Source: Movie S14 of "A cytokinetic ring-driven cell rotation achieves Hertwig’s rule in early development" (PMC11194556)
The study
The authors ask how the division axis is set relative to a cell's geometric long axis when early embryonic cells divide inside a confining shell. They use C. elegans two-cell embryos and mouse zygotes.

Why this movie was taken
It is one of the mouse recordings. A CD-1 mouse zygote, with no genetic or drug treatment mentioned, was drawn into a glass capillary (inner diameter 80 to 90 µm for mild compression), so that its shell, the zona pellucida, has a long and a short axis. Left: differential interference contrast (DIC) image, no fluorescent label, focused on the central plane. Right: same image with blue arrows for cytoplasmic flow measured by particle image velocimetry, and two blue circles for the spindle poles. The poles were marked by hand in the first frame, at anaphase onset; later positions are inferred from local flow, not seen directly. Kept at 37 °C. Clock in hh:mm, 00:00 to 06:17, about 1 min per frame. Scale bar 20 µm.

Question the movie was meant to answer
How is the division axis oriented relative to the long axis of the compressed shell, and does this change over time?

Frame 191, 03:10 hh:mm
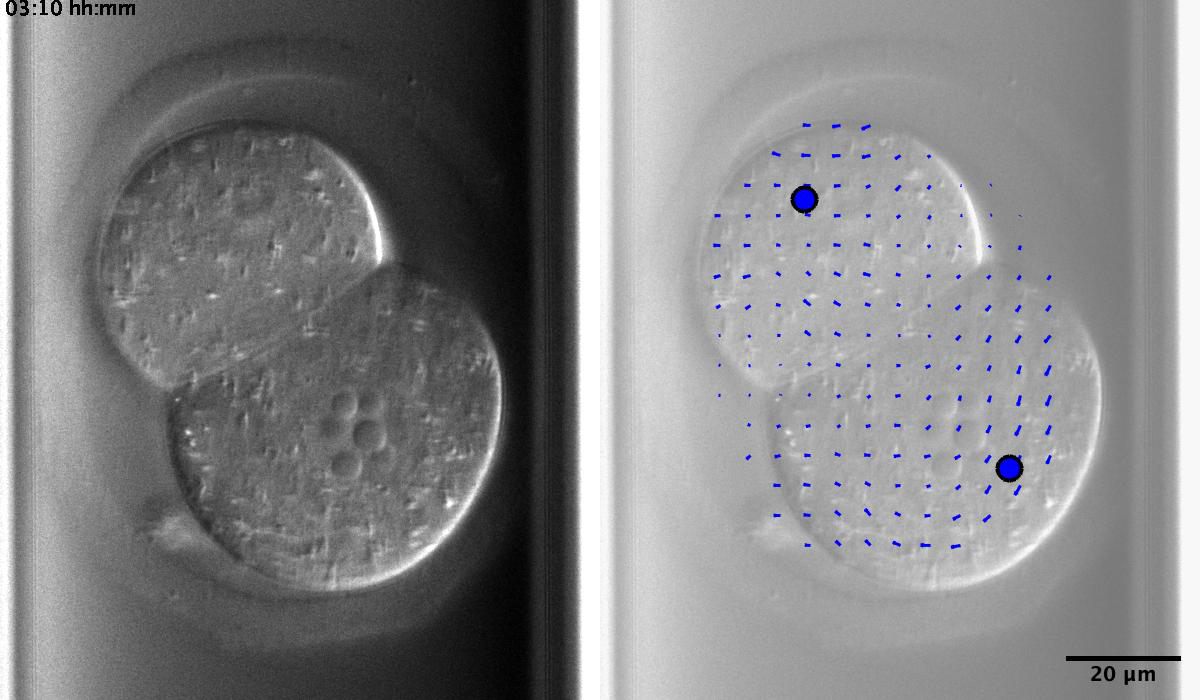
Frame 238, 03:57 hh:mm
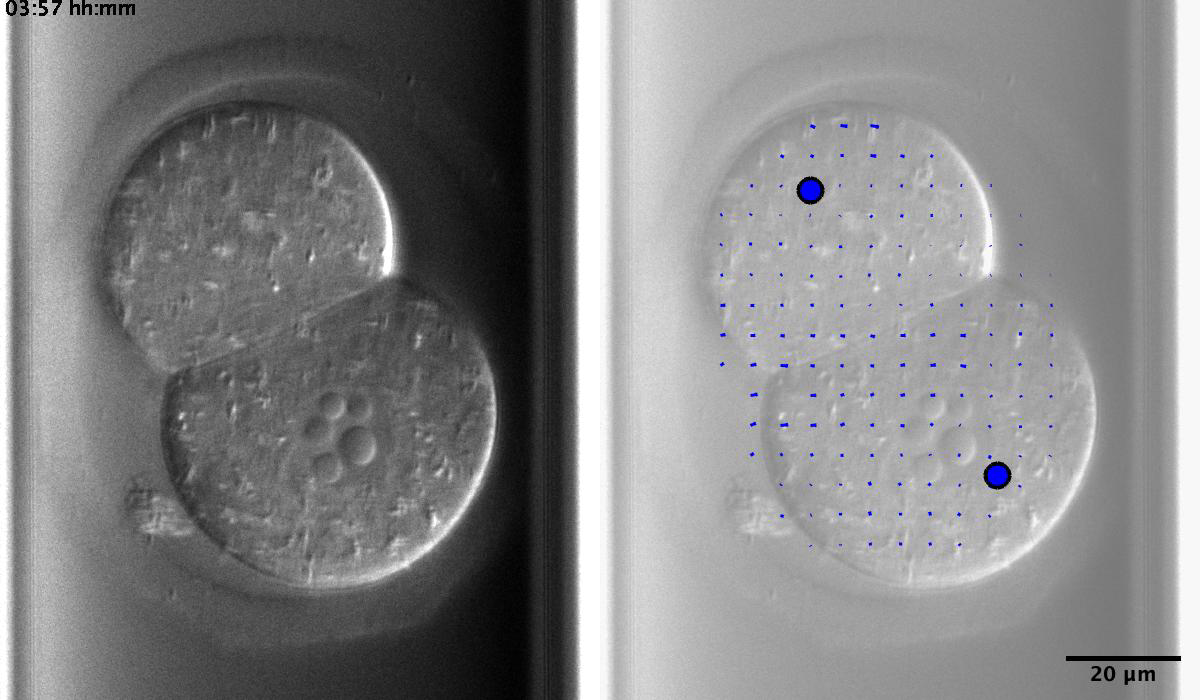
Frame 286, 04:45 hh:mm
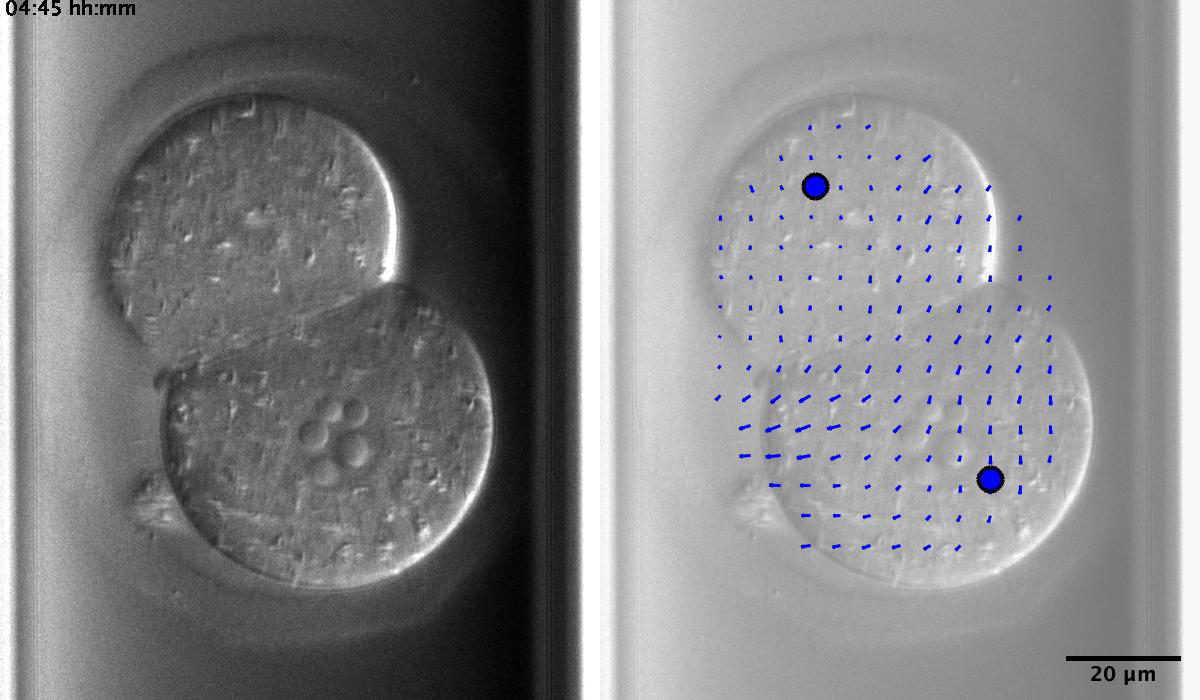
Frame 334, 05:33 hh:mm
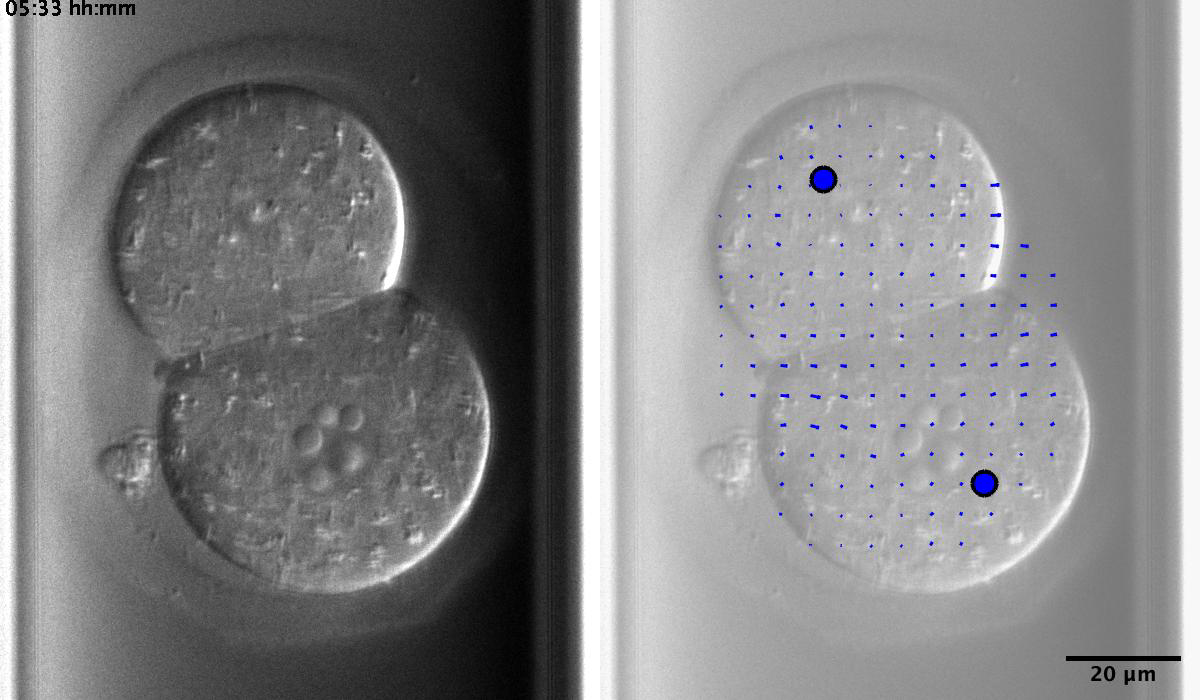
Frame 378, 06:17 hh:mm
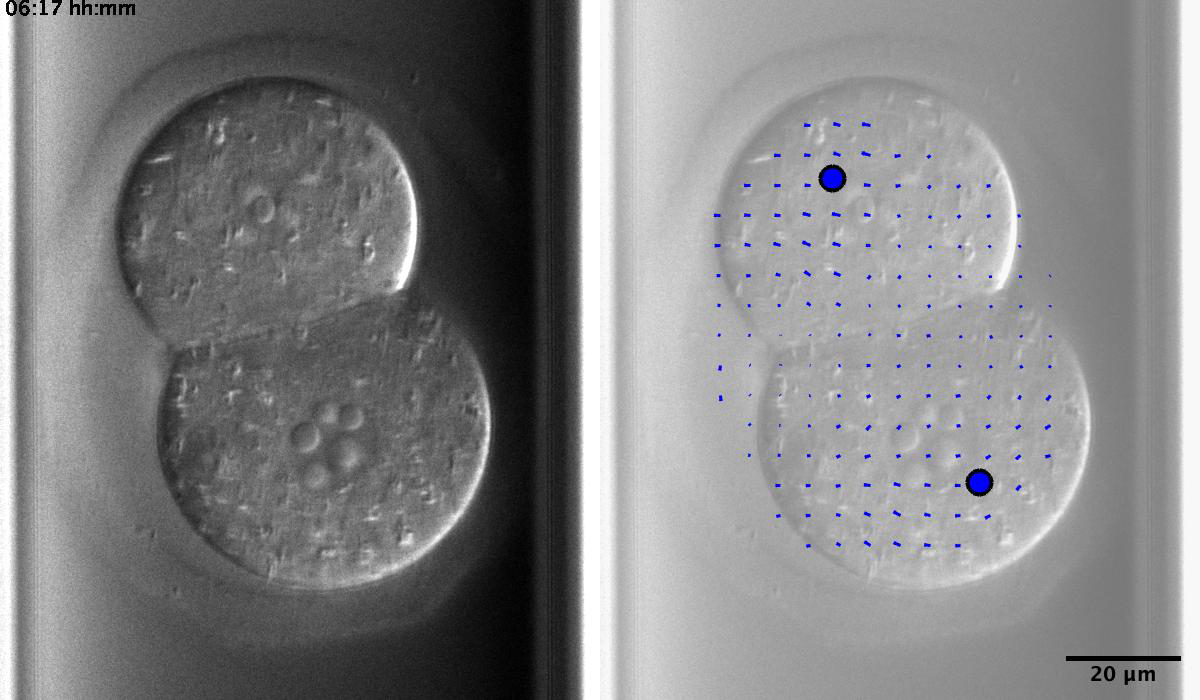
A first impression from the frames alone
Late alignment looks like one blastomere sliding over its sister, not the pair rotating as a rigid body. Seen: between about 03:24 and 06:17 the line from the NPB cluster to the round body in the farther blastomere turns from roughly 26° to 16° from the long axis (my estimate from the contact sheets). The NPB rosette itself seems to rotate only about 3 to 5°, near my measurement error. The farther blastomere shifts sideways by several µm while its sister nearly holds still. Earlier notes repeatedly found the contact swinging more than the granules (8 to 9° against 3° up to 03:57; 10° against 5° up to 01:06). Inference: cells slide or remodel their contact as well as co-rotating, so the division axis can change without each cell's contents turning equally. An alternative is that the nucleus rotates independently of its cell, or that out-of-plane roll changes the projected angles.

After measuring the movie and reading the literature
The two cells turn mostly together, little sliding
In the last three hours of one mouse two-cell recording, the line joining the cells, the border between them, the granules in each cell and the nucleus all turn the same way by about 10 to 14 degrees inside a shell that does not turn, so the pair rotates nearly as one piece, with at most a few degrees left over for sliding.

Limits first: this is one embryo in one focal plane; no other recording reaches the late phase, and 3D motion cannot be tested.

The claim was that late alignment looks like one blastomere sliding over its sister, because a line between the cells turns about 10° while the nucleolus rosette turns only 3 to 5°.

The first half holds. The line from the nucleolus cluster to the farther cell's body goes from 26.0 to 15.0°, and the centre line changes by about 10°. The second half does not. Five tracked nucleolus bodies give 11.1° of rosette rotation, with 10 of 10 pairwise vectors turning the same way, and separate registration of the nuclear region gives 10.8 to 11.1°. Granules turn 10 to 11° in the farther cell and about 14° in its sister, at six frame gaps; synthetic turns are recovered to 0.01°. The contact turns 13.6°. Two shell specks move without rotating, although cruder shell measures that included debris and wall gave 3 to 5°.

So most of the change is a common turn inside the shell. The sideways motion of the farther cell, against little motion of its sister, fits a turn centred nearer the larger cell; that is inference.

The pair is not perfectly rigid. The lower cell and the contact exceed the upper cell and centre line by about 3.5 to 4°. In frames 333 to 375 the lower cell, its nucleus and the contact turn about 3.7° while the upper cell and centre line turn about 1°. This could be slip of under 2 µm, contact remodelling, circulation or out-of-plane roll; midplanes were chosen by hand. Its sense is opposite to the reader's argument, since contents turn more than the line, not less.

The source paper already states that in 2 of 10 mildly compressed embryos the two-cell embryo continues a slow rotation, presumably from space constraints, without separating the cells. Figs 5, S8 and S9 add no late decomposition. Graham 2021 reports slow boundary rotation in a static shell for up to 10 h and opposite circulation in sister cells.

Earlier, frames 41 to 101, the upper cell's contents turn about 30° while its sister nets about 4°. This resembles that published circulation. At 44 to 80 min, one other movie co-rotates, one counter-rotates and one is unclear.

The late-sliding finding should be dropped as stated: it rests on an underestimate of rosette rotation.

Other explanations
1. Sliding or contact remodelling dominates, contents turning much less than the line: measured contents turn as much or more. Probability 0.07. As a minor component giving the 3.5-4° excess: about 0.45, because lower cell and contact exceed upper cell at every gap and in the last quarter.
2. Nucleus turns independently: nucleus lags its cytoplasm by about 3° overall, mostly in the two middle quarters (1.9 v 3.6, 0.9 v 2.5°), and matches it in the first and last. Real or NPB rearrangement (pairwise spread 8-18°). As the main cause 0.03.
3. Out-of-plane roll or changing slice: midplanes were picked by hand per time point from a 2 µm-step stack and the farther body comes into focus late. It may explain the excess; as main cause 0.05, since five readouts agree in sense and rough size.
4. Stage or capsule rotation: refuted by the specks.

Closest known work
PMC8713988 (Graham 2021, opened), nearest: uncompressed mouse two-cell embryos 'pitched, rotated and probably rolled inside a static ZP'; boundary rotation concentrated in the first hour, slower for up to 10 h (n=7); cytoplasmic vorticity sign differed between sisters in 15/18. Same: slow boundary rotation in a static shell and unequal circulation in sisters. Differs: no capillary. It credits Kurotaki 2007 (not opened).
PMC11194556 (source, opened in part): same embryo, slow rotation stated, cells not tracked separately.
PMC7864451 (packing simulations): seen only in search results.
Left as new: only a per-cell decomposition in one embryo, a measurement rather than a new phenomenon.

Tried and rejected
Whole-zona-band registration gave 2.9° and automatic specks 4.6°: both go against a still shell. Rejected because the band includes moving debris and the automatic points include capillary wall and cell edge; only two hand-chosen specks remain. First contact fit hit its search limit until about frame 270 and its frame 207 value (17.0°) was an outlier; the wide unconstrained search jumped between 23 and 36° at frames 149-195. Replaced by the constrained fit, so the reader's earlier contact-versus-granule figures remain unreproduced. Early registration at gap 6 had NCC 0.65 and was repeated at gaps 2-4; gap 4 still fell to 0.48 in its first segment. Gap 42 late registration had NCC 0.53-0.75 but agreed. One import error.

